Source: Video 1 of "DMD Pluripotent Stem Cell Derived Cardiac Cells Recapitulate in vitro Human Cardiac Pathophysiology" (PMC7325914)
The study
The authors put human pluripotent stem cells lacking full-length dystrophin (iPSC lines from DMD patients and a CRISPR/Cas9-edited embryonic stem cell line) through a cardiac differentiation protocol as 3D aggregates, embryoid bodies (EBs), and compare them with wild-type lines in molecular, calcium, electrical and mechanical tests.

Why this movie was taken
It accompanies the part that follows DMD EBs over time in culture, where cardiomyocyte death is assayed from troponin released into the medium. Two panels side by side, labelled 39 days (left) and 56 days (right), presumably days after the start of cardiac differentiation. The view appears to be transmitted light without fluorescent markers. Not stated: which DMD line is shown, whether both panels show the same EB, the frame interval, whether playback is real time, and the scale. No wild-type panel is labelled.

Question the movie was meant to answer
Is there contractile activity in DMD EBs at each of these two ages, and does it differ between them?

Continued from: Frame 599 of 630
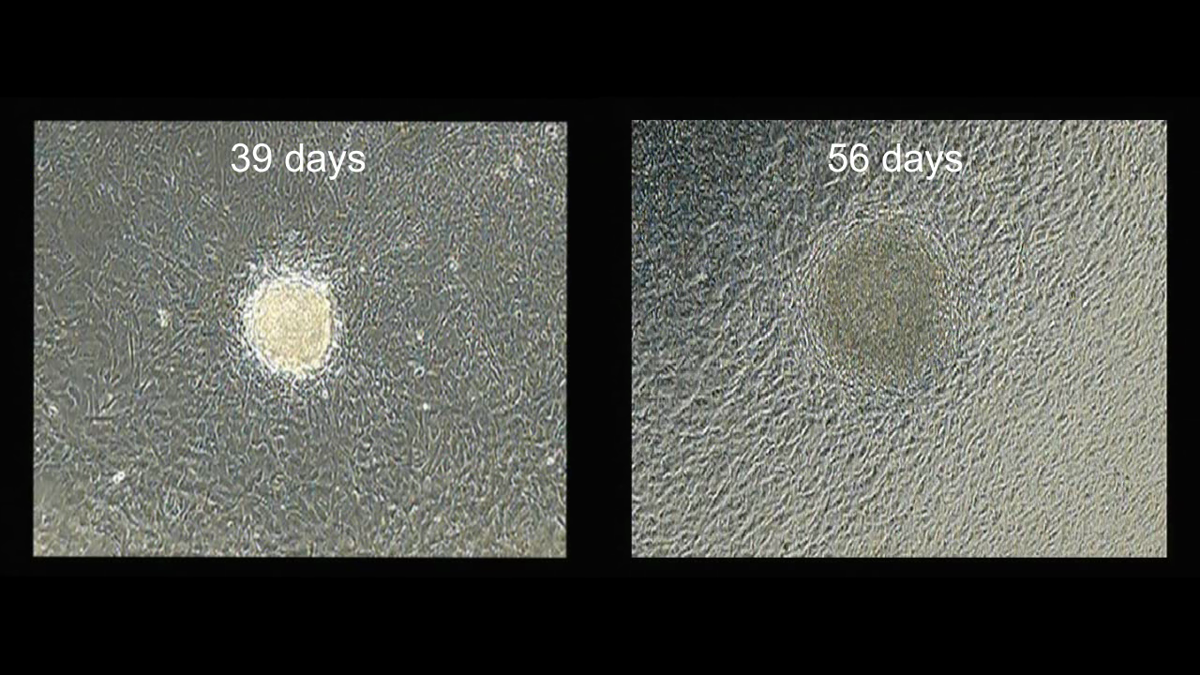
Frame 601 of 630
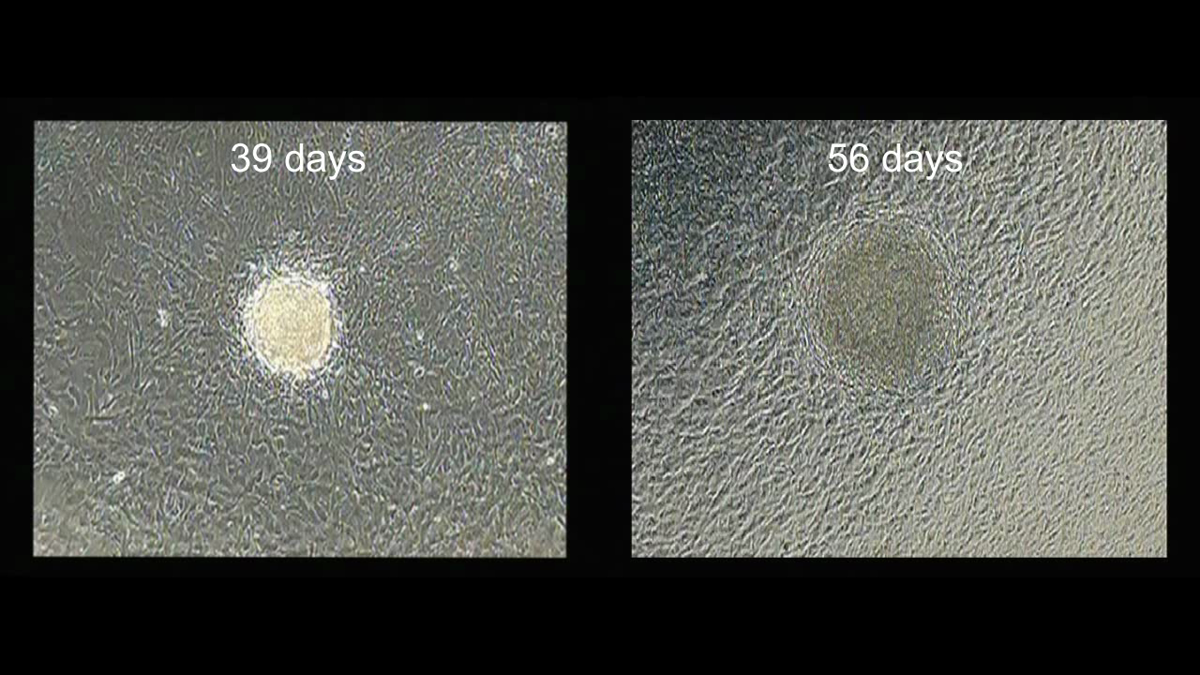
Neither EB contracts over these two frames. At 39 days, the mound's flank keeps its distance from the rounded cell and the small bright cells beyond it, and the elongated cells between them are not drawn inward. Fine texture changes all at once across both cultures without displacing any tissue, so this is a video-encoding refresh. The clearer lower edge of the 56-day core comes with no inward movement of the rim.

The interval is less than a tenth of a second if playback is real time, too brief to say anything new about beat rate. At 39 days it falls in the rest that follows a completed beat; at 56 days it extends the long pause since the EB's one contraction.

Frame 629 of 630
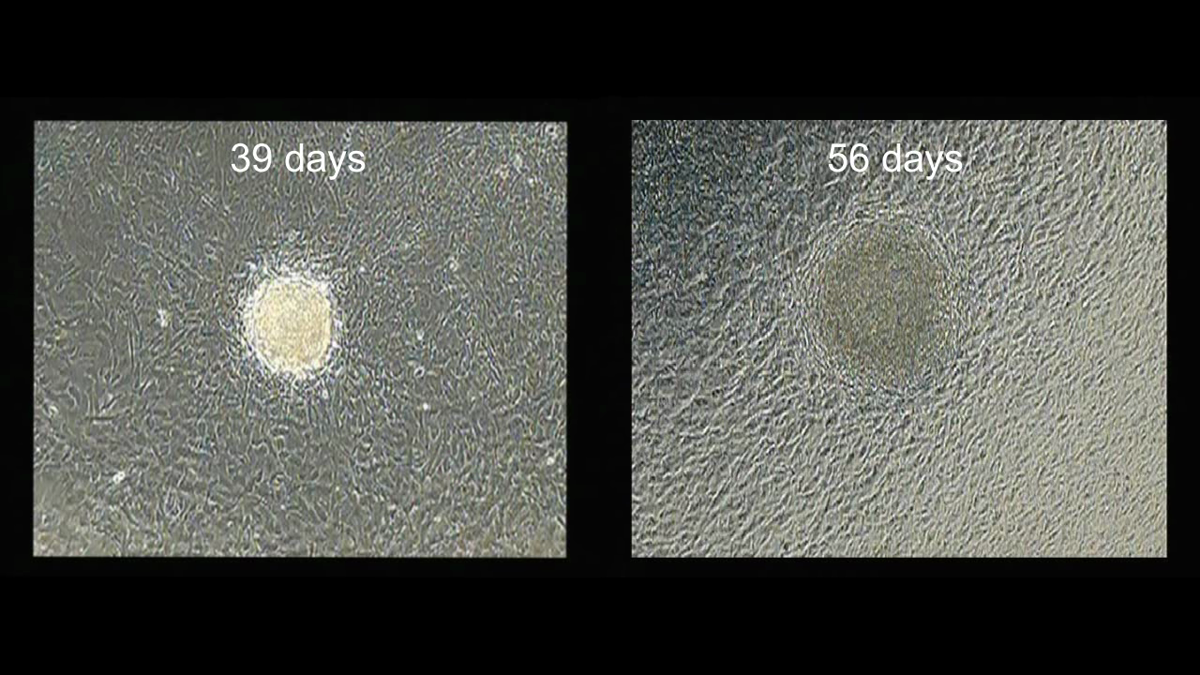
Both EBs rest to the end of the movie. At 39 days, the elongated cells running toward the mound, the small bright cluster and the rounded pair hold their positions, and the mound keeps its relaxed outline, as expected in a pause that began only about 50 frames before the end. At 56 days, the rim and surrounding bands stay in place.

Over the whole movie, both ages show contractile activity. The 39-day EB made three complete, similar, small beats at nearly even spacing, after what was probably the end of another. The 56-day EB made a single contraction, about five times larger relative to its own size and strong enough to drag the surrounding sheet, then stayed quiet for more than 460 frames. The older EB thus still holds enough living, coupled cardiomyocytes to squeeze the whole aggregate, but it is excited less often in this recording. Age, a different EB, the number of cardiomyocytes or chance irregularity could all explain that. Without a wild-type EB or a calcium recording, the movie cannot assign it to loss of dystrophin or to cardiomyocyte death.

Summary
In EBs, cardiomyocytes beat when pacemaker depolarisation spreads through gap junctions, calcium activates myosin, and coupled cells shorten together. Loss of dystrophin weakens the link between actin, membrane and matrix, so repeated shortening can injure these cells. Here both EBs stayed attached and both contracted, with long rests between. The 39-day EB made three complete beats, starting near frames 151, 357 and 552, and was probably finishing another when the movie opened. Each narrowed the mound by only about one percent of its radius, mostly along one flank, held for ten or more frames and relaxed, lasting 22 to 26 frames in all (just under a second, if playback is real time at 25 to 30 frames per second). The crowded margin absorbed the movement. The 56-day EB contracted once, from about frame 139. It was tightest near frames 147 to 151 and had lost about 90 percent of its shortening by frame 169. Its margin drew in by roughly five percent of its radius and pulled the surrounding sheet inward. It was then still to the end.

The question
The movie answers the first part: contractile activity is present in these DMD EBs at both 39 and 56 days. The two differ in this recording. At 39 days the beats are small, alike and nearly regular, about 195 to 205 frames apart, or seven to nine per minute at an ordinary video rate. At 56 days there is one beat in 630 frames, larger relative to the EB's own size, with more than 460 quiet frames after it. This does not show that contractility grows or that rhythm fails with age: there is one EB and one 56-day event, the scale, true frame rate and identity of the EBs are unstated, and optics differ between panels. Activity at 56 days shows that not all cardiomyocytes have died, but nothing here measures death or ties slow beating to dystrophin loss.

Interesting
First, the 56-day contraction pulls the attached sheet in from all sides, fading with distance, whereas the 39-day beats are lost within the mound's margin. More contracting cells, or tighter attachment to a denser sheet, might explain this. I am confident of the movement, not its cause; traction-force mapping plus troponin and collagen staining would test it.

Second, both EBs fire slowly. Cardiomyocytes from two other DMD patients fired at about 18 to 22 beats per minute against 47 in controls, with prolonged action potentials [PMC6378185], so slow pacing and the long 39-day plateau could share that basis. My confidence is low without a wild-type EB and a known frame rate. Long recordings with voltage or calcium imaging in mutant and wild-type EBs, with and without pacing, would test it.

Third, the three 39-day beats move the same flank each time. A fixed cluster of cardiomyocytes there is likely, but softer tissue on that side could do the same; confidence is moderate. Calcium imaging followed by troponin staining of the same EB would separate these.

